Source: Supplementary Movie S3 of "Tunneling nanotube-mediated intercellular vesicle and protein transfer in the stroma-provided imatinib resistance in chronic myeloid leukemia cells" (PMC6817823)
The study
The authors culture human HS-5 bone marrow stromal cells, alone or with K562 chronic myeloid leukemia cells. They study tunneling nanotubes (TNTs), which are long, thin membranous structures that connect distant cells and do not touch the substratum. They ask whether cells exchange material in these cultures, and whether any exchange affects how leukemic cells respond to the drug imatinib.

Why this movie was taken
It is a live time-lapse of a TNT between stromal cells, made to examine the tube itself over time. The file has one panel in greyscale, which looks like transmitted light; no fluorescent marker is visible and no drug treatment is mentioned for it. The cells are taken to be HS-5 from the matching figure legend, as the movie has no descriptive caption. A thin straight line linking two cell bodies near the middle of the field is presumably the TNT. There are 90 frames; no clock is printed and the frame interval is not given. Scale bar 15 µm.

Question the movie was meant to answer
Does anything change along the TNT over time, and if so, where, in which direction and how steadily?

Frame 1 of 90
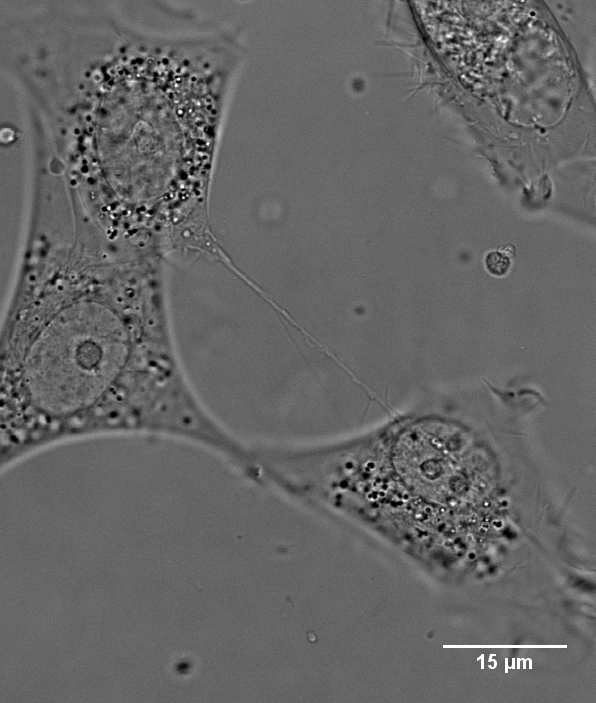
Two stromal cells, presumably HS-5, are joined by a taut membrane thread about 30 µm long that runs directly across the cell-free gap between them, as expected of a tunneling nanotube held up by its two ends. In other cells such tubes are plasma membrane around an actin core, sometimes with microtubules. Motors or membrane flow can carry vesicles, lysosomes or mitochondria along them, and material passes between cells if the far end is open or cargo is released and taken up there.

The upper cell draws out into a tapering, granule-containing cone where the tube begins, whereas the tube meets the lower cell abruptly beside its nucleus. That asymmetry hints that the upper cell built or feeds the tube, but a still image cannot show direction. Slight thickenings along the tube, clearest near the lower cell, could be cargo, membrane swellings or side attachments. A broader process from the lower cell also reaches the neighbouring stromal cell, so the tube is not its only contact.

Both cells look healthy, with intact nuclei, visible nucleoli and many refractile granules around the nucleus, probably lipid droplets or lysosomes. The movie will test whether any thickening travels, which way, and whether it enters a cell; without a label its contents stay unknown.

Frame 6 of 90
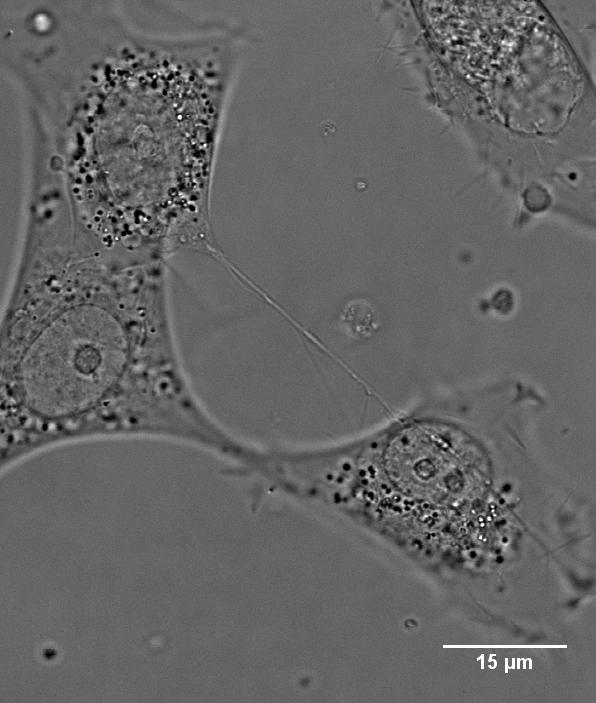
The tube holds its tension and connection while its surface stays active, and one part of it is already moving. A small thickening nearer the upper cell shifts about 2.5 µm toward that cell, partly because the cone draws back by about 1 µm; it may be cargo or a membrane bulge carried along the tube. A second, short swelling about midway stays near the same spot and varies in clarity, which fits a local membrane dilation or stalled cargo better than steady delivery. No thickening is seen entering either cell. The fine side thread now leaves the tube nearer the midway swelling, a few micrometres closer to the lower cell. Probably its attachment slid or was remade; the movie does not separate these. Near the upper cone the tube looks doubled, perhaps two strands lying side by side.

One correction: the tube may not end at the lower cell's nucleus. A straight line crosses the nucleus in register with it and emerges on the far side, so the tube may pass over this cell, or tension may align an internal fibre.

Granules in the lower cell regroup and its peripheral filaments change, so organelle movement and edge remodelling continue.

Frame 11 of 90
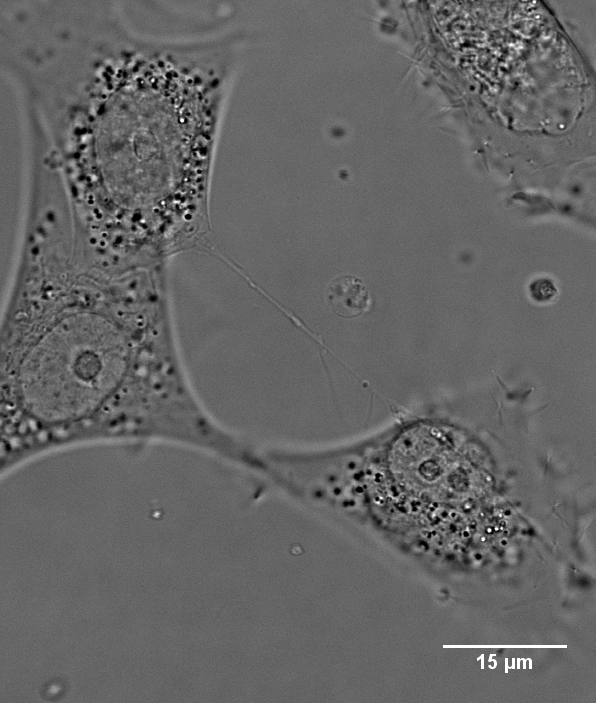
Two swellings now travel together along the tube toward the upper cell. The midway one, nearly stationary before, drifts about 2.5 µm in small steps, and the fainter thickening ahead of it continues by a similar amount. A small bead close to the lower cell rounds up and follows by only about 1 µm. All three move the same way, with the bead lagging, so stretch of the tube, flow of its membrane or actin core toward the upper cell, and motor-carried cargo could each contribute. Meanwhile the base of the side thread slides the opposite way, toward the lower cell, so it is not simply carried along. Neither swelling has reached the upper cell, so transfer is not shown.

The tube looks thinner between the midway swelling and the lower cell, perhaps partly from focus. At the lower cell it now splays into a small foot of several strands, probably a remodelled anchorage. The line across the nucleus persists, leaving the tube's true end unresolved.

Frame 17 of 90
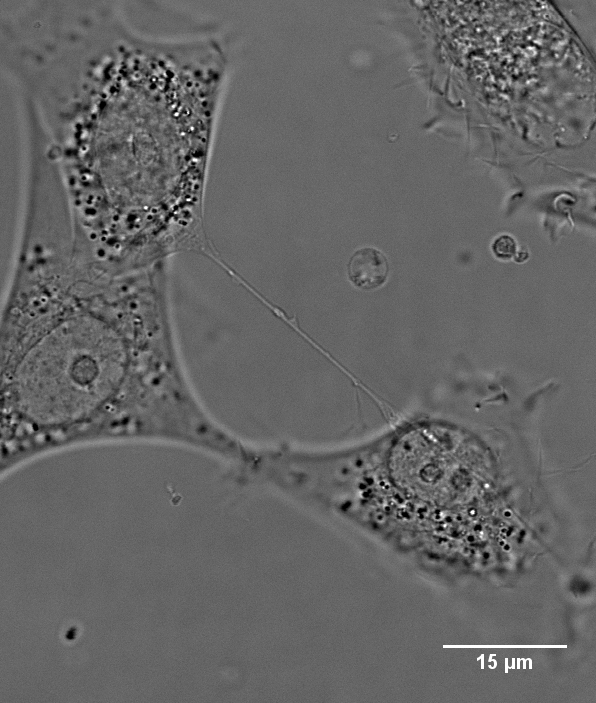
The tube's contents keep moving toward the upper cell in a coordinated way. The midway swelling advances about 2.5 µm and the fainter one ahead of it nearly 3 µm, almost keeping their spacing, while the bead near the lower cell follows by only about 1 µm. A shared drift like this fits flow of the membrane or actin core toward the upper cell, or cargo moving at similar speeds, with some stretch of the tube toward the lower end. The leading swelling is still about 4.5 µm from the cone, so no delivery is shown. The midway swelling now has a small spur trailing it.

The side thread's base runs about 7 µm the other way, reaching the bead, while the thread shortens and its tip moves less. It is probably zippering into the tube, which looks thicker behind it, although sharper focus may contribute. If so, its opposite motion does not argue against sliding of the main tube. The lower foot is drawn out into a clearer cone, so anchorage is still being remodelled under tension.

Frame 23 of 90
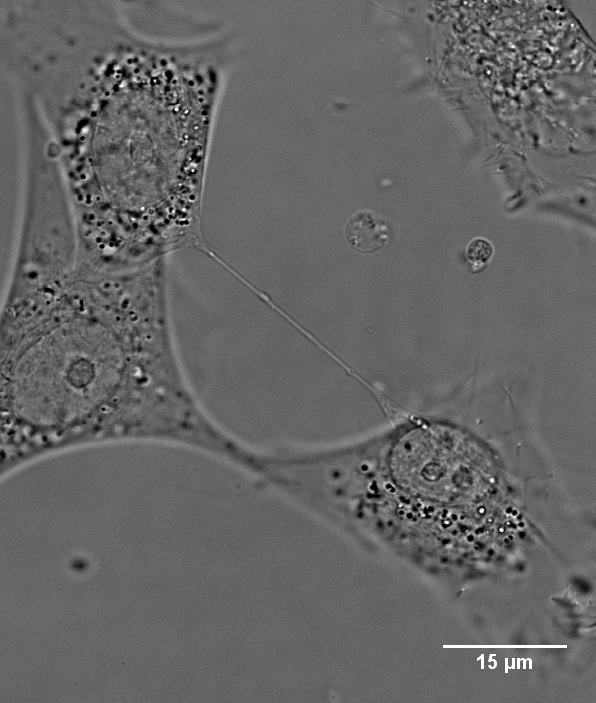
The directed movement toward the upper cell now extends beyond the free tube into the lower cell. A row of bright, refractile granules at the edge of the nucleus, aligned with the tube, shifts about 2 µm in small successive steps toward the tube's mouth. The midway swelling advances about 2.5 µm and the bead about 1.4 µm, while the point where the foot splays also moves up the tube. This shared direction strengthens the case for a common pull or flow, perhaps along actin or microtubules continuous with the line that still crosses the nucleus. The unequal distances suggest that some stretching or independent transport is added.

The leading swelling goes farthest, about 3 µm, at the same even pace as before. It remains a distinct thickening and now lies about 2 µm from the upper cone, so it is close to arriving but not delivered. The granules may be vesicles or lipid droplets approaching the tube, but they remain at its base. The side thread is no longer distinct, consistent with absorption into the foot or tube, and the midway swelling has lost its spur.

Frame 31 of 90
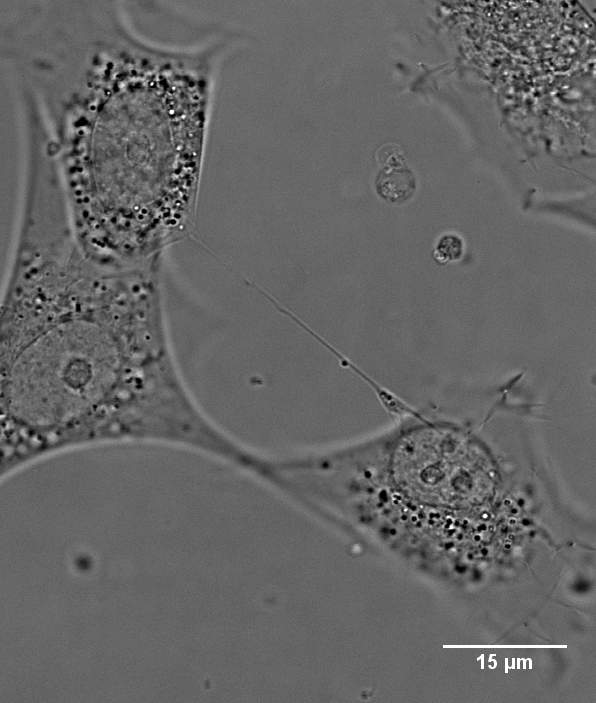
The lower cell now loads granules into the base of the tube while, at the other end, the leading swelling reaches the upper cell's cone. The refractile row that waited at the nuclear edge advances about 4-5 µm toward the upper cell: its leading granules enter the cone-shaped base first, the others close up behind, and then the group nearly stops. The base becomes a spindle-shaped bulge around at least two or three granules, with a narrower strand still joining it to the cell. In neuronal cells, vesicles and mitochondria wider than the tube make it bulge (PMC6341166), and that is probably happening here. The granules change from bright to dark, likely a focus effect.

The leading swelling closes to about 1 µm from the upper cone by frame 26 and is gone from the tube in the next frame. It probably merged with the cone, but the upper tube fades at the same time, partly from focus, so entry of its contents cannot be judged. The midway swelling moves about 2.5-3 µm the same way. The bead shifts only about 1.5 µm, no more than the upper anchor retreats, so it comes no nearer. Such unequal motion rules out the tube sliding as a rigid whole; flow, graded stretch or separate transport remain. The granules remain behind the bead, so they have entered the base but not crossed.

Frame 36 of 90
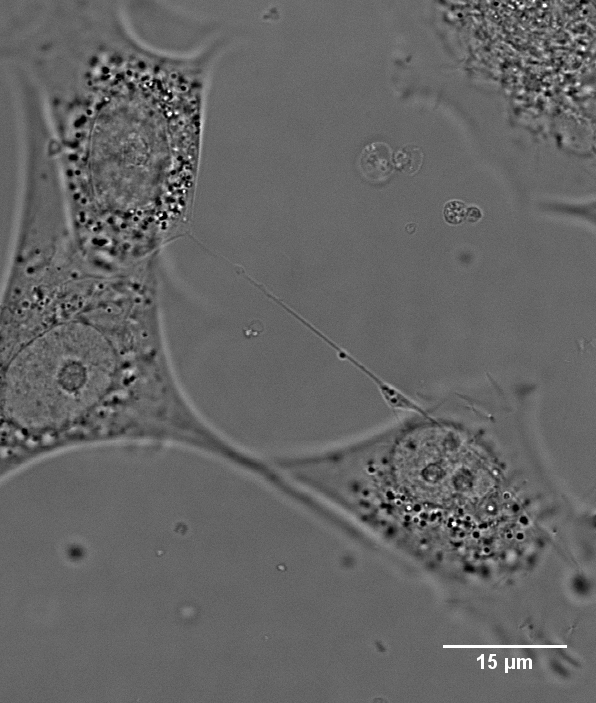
The granules have stalled inside the tube's base. The bulge barely moves, and the granules within it regroup from a short row into a compact cluster of about three, so they have neither moved on along the tube nor returned to the cell body. The narrow tube beyond probably restricts their passage, or they have lost their motor or track; the frames cannot tell these apart.

Farther along, movement toward the upper cell continues steadily. The bead creeps about 1 µm, while the midway swelling and a kink behind it each advance about 2 µm. This graded motion, least near the lower cell, fits stretching of the tube, or membrane flow toward the upper cell, as well as transport of separate cargoes.

The swelling now looks like the front of a thicker segment continuous with the lower cell, with a thinner strand ahead. That segment may be advancing along an older strand. Its front remains about 7-8 µm from the upper cell, so no delivery is shown.

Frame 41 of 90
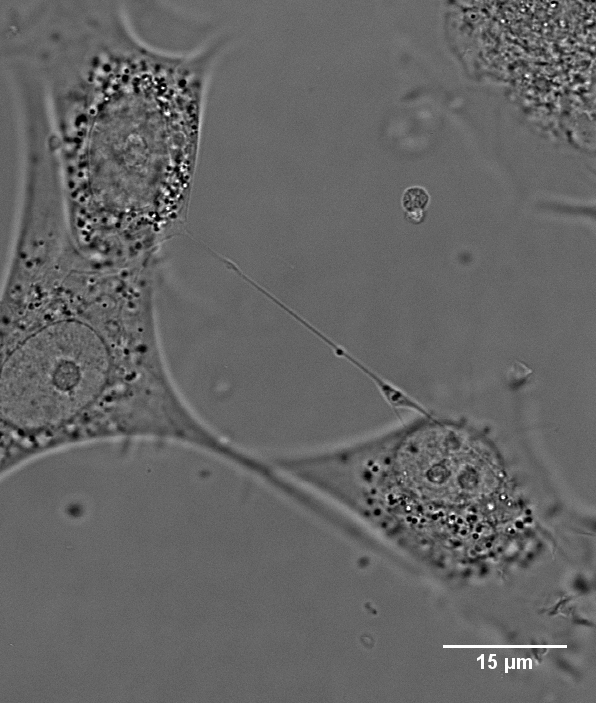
Movement along the tube slows, and the granules in its base still make no net progress. The front of the thicker segment advances only about 1 µm toward the upper cell and the bead about 0.5 µm, roughly half their previous steps, while the bulge stays put. The main gain in spacing is between bulge and bead, so the near part of the tube is probably stretching or paying out material beyond a fixed base.

Within the bulge, the granules repeatedly regroup, from a trio to a row to a tight pair, but none passes into the narrow tube. They are therefore confined rather than immobilised. Thin strands still tether the bulge to the lower cell, which could brace it under tension.

The kink behind the front flattens, leaving the thicker segment straighter, consistent with tightening or smoothing of its membrane. The thinner strand ahead remains about 7 µm long, so delivery is still not shown. Around the lower cell, fine projections change from frame to frame, probably ruffles or filopodia of an active margin.

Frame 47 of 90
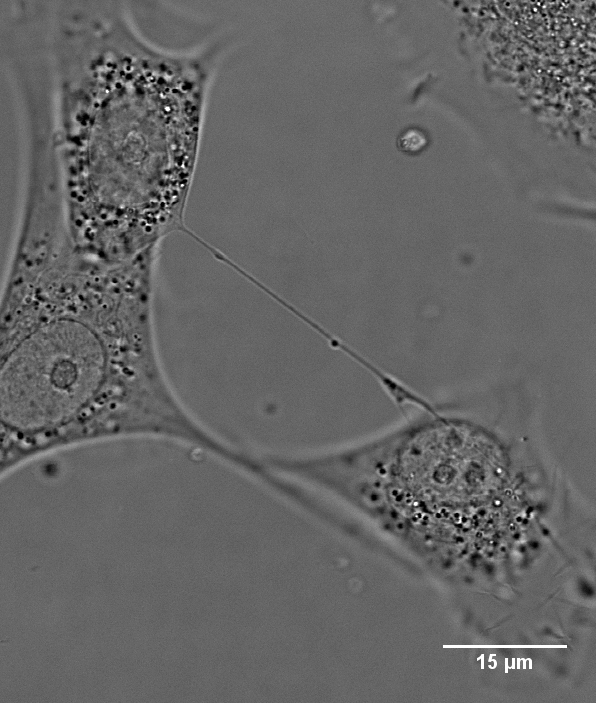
The tube's advance toward the upper cell resumes, so the earlier slowing was not the start of a stop. The front of the thicker segment moves about 1.5-2 µm and the bead about 1 µm. The granule-filled bulge, nearly fixed before, now shifts by perhaps 0.5 µm. Two of its granules close up at its front while a third falls back to the root of the side strand, so the cluster is spreading along the base. Meanwhile the lower cell's nucleus moves slightly the other way, and the strand behind the bulge becomes longer and, if anything, thicker, although focus may add to its width. Pull from both ends alone would thin it, so membrane or cytoplasm is probably being fed in from the lower cell as the base is drawn out.

At the upper cell, the tube meets a small fork whose arms reach the cell edge. Sharper focus reveals this anchor, so it need not be newly formed. The front remains about 6 µm away and no granule leaves the bulge, so delivery is still not shown.

On the lower cell's far side, a dark granule now lies on the outgoing process, but whether it is travelling outward is unclear.

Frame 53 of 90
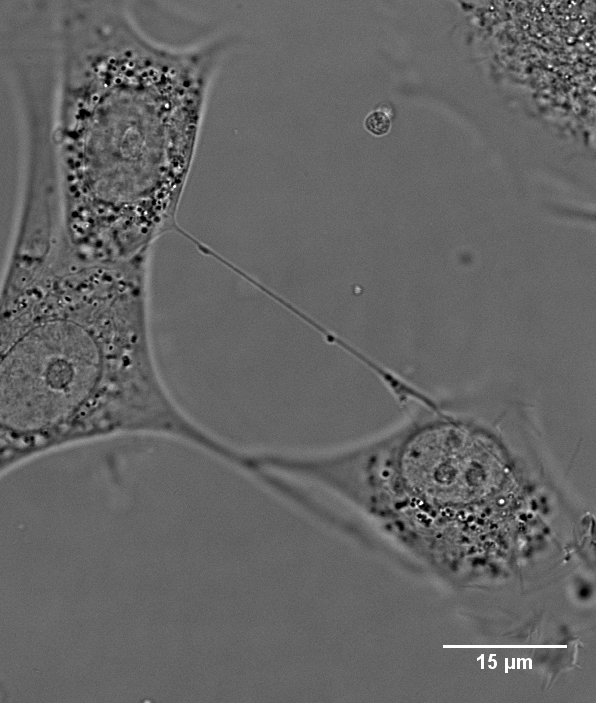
The front of the tube's thicker segment keeps closing on the upper cell, although part of this motion is the upper cell's own. The front advances about 2 µm in small, even steps, while the forked anchor and the adjoining stromal cells draw back by about 0.6 µm. The remaining gap therefore shrinks by only about 1.4 µm, to roughly 4.5 µm. The lower cell hardly moves, so the tube is probably lengthening slightly under this pull.

The bead moves about 0.9 µm and the granule-filled bulge barely at all, so spacing grows all along the thicker segment. Stretching can explain that gradient, but uniform stretching would lengthen the thin strand ahead too, and it shortens instead. This favours a segment extending along an older strand, or the strand being drawn into the upper cell. The front's lopsided shape, bulging to one side of the thread, suits the first. The granules spread into a loose row yet stay in the bulge, so delivery is still not shown.

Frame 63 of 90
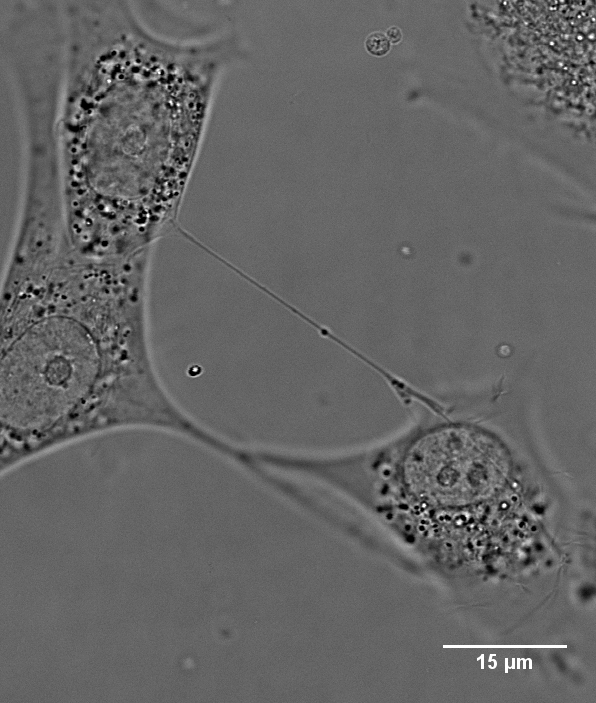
The front of the thicker segment now reaches the upper end of the tube. It moves in small steps until it lies within about 1-2 µm of the fork at the upper cell. It then flattens against the fork's root in the last frame, where the tube is again sharp, so the loss is not simply a focus effect. Its membrane probably spreads into the anchor; whether any contents enter the cell cannot be seen.

The rest of the tube is drawn out from both ends, as the granule-filled bulge reverses direction. The bulge drifts about 1 µm toward the lower cell, whose nucleus recedes slightly, while the bead moves about 1 µm toward the upper cell, pausing for several frames before starting again. Their spacing grows by roughly 2 µm, so the intervening tube is probably stretching or gaining membrane. A motor pulling individual cargo could explain the bead, but not so simply this opposed motion. The granules stay trapped, and none passes into the narrow tube.

At the lower cell, the tube's foot now splays into separate strands. The line crossing the nucleus continues into the far-side process, favouring a load-bearing strand over or through this cell.

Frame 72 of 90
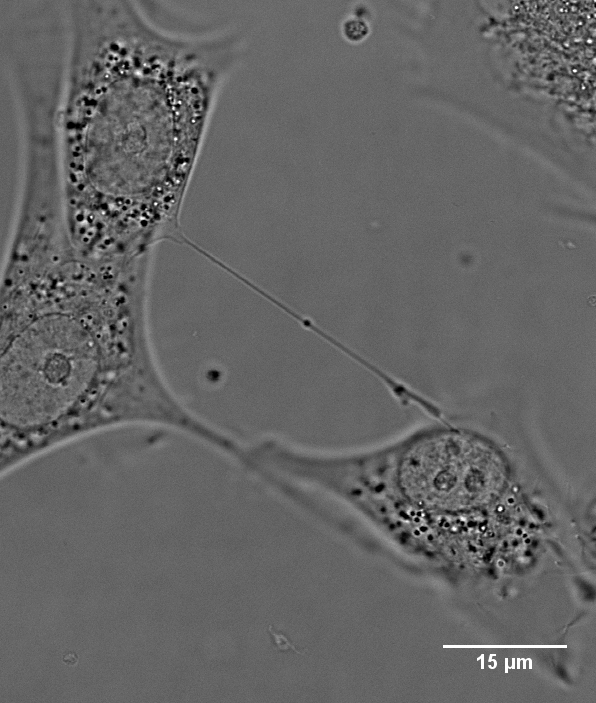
The bead now runs along the tube largely on its own: it moves about 2.5 µm toward the upper cell, slowly at first and mostly in the second half of the interval, while the granule-filled bulge stays near the lower cell. Bulge-to-bead spacing therefore grows by roughly 2.5-3 µm. Stretching cannot be excluded, but the lower nucleus retreats by less than 1 µm, so faster motor-driven transport or membrane flow probably contributes. The bead is still about 18 µm from the upper anchor, so nothing is delivered.

At that anchor, the fork junction shifts about 1 µm down the tube within the first few frames, before the bead is fastest, and its arms lengthen. Because this happens where the thicker segment's front has just flattened, the swelling's membrane is probably spreading into the fork, although partial unzipping under load would look similar. A link to the bead's faster run is a guess.

The bulge's granules pack into a tighter knot. Its splayed strands narrow to one tapered tether, and the side strand shortens to a stub, probably by retracting or zippering. Load then rests mainly on the thread at the nucleus.

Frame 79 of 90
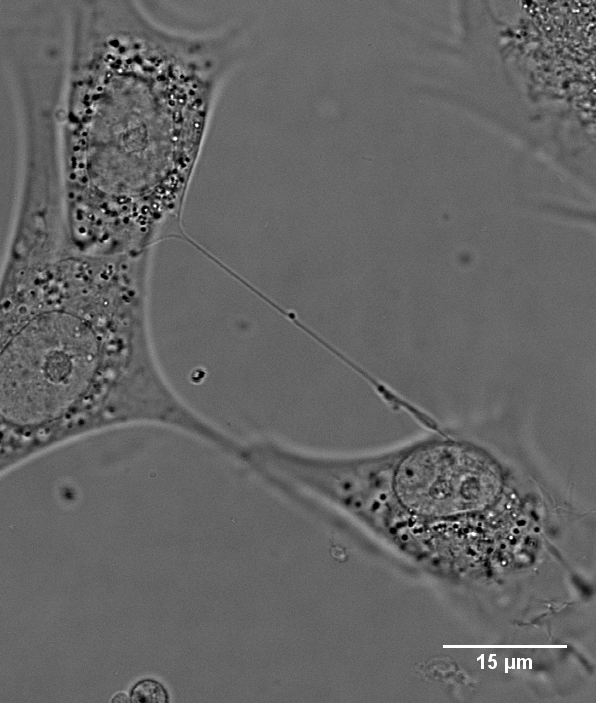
The granule-filled bulge breaks its stall and moves about 1.5-2 µm toward the upper cell, reversing its earlier drift, so the last note's picture of a bead travelling largely on its own no longer holds. Most of this step comes early, as the compact knot opens behind a leading granule. The bead barely moves then, but later catches up, ending about 2 µm closer to the upper cell. Their spacing therefore shrinks and recovers to about 14 µm, while the whole tube stays near 40 µm long. Whole-tube stretching cannot explain this; cargo transport or membrane flow in separate bursts fits better.

Behind the bulge, the tapered base lengthens by about 2 µm, probably as membrane is drawn up with the granules. The lower cell's nucleus and the thread's attachment shift about 1 µm sideways, so the tube swings around its upper anchor, which stays forked and nearly fixed. The bead remains about 16 µm from it, so delivery is still not shown.

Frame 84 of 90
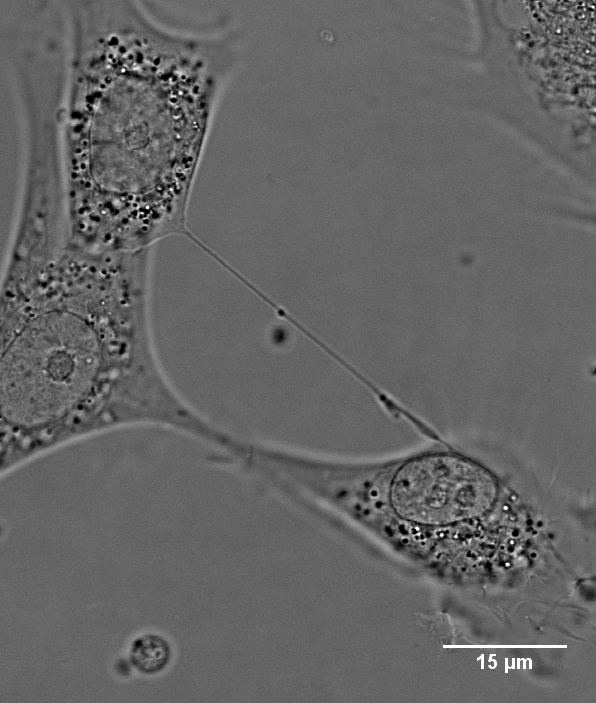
The bead continues along the tube alone, while the granule-filled bulge stalls again. After a brief slowing, the bead moves in small, even steps and ends about 1.4 µm closer to the upper anchor, leaving roughly 15 µm to go. The bulge stays about 10 µm from the tube's lower attachment and is carried about 1 µm with the lower cell as it shifts, ending about 0.5 µm farther from the upper anchor. Spacing between bead and bulge therefore grows from about 14 to 16 µm, although the whole tube lengthens by less than 1 µm.

Whole-tube stretch is too small to explain that growth, so the bead is probably transported or carried by membrane flow, unless stretching is concentrated in this segment. The last step by the bulge was thus a burst, not the start of steady passage. Its granules remain grouped behind one leading granule, probably held by the narrow tube ahead or the tether behind. The dark body beside the tube drifts in the medium and is not cargo. No delivery is seen.

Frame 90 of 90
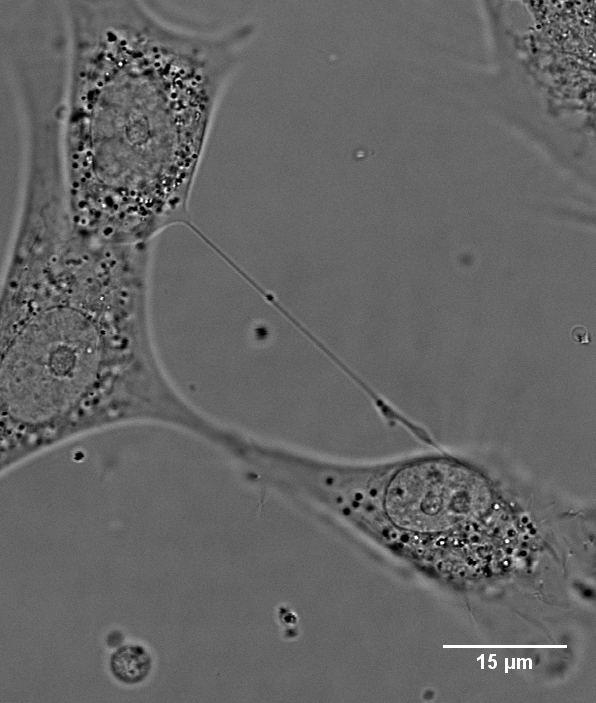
The bead keeps travelling toward the upper cell while the granule-filled bulge remains stalled, so the two still behave as separate loads. The bead advances about 2 µm in small, even steps. Because the upper cell draws back by nearly 1 µm, its distance to the anchor falls only to about 14 µm. The bulge keeps its 10 µm spacing from the lower attachment and follows that cell's slight shift, so bead-to-bulge spacing grows from 16 to about 18.5 µm while total tube length barely changes. Uniform stretch cannot do this; transport or membrane flow from the lower cell's side is likelier.

In the lower cell, granules also spread about 2 µm into the broad process toward its neighbour, so organelle movement is not confined to the tube.

Overall, the tube shows net movement from lower toward upper cell. Two swellings travelled steadily to the tube's upper root and were lost there. The bead gained little until about frame 60 and then moved steadily, whereas the bulge was stop-and-go, with a brief reversal. Neither bead nor bulge arrives, and nothing is seen inside the upper cell, so the movie shows movement along a TNT, not proven exchange, and its contents remain unidentified.

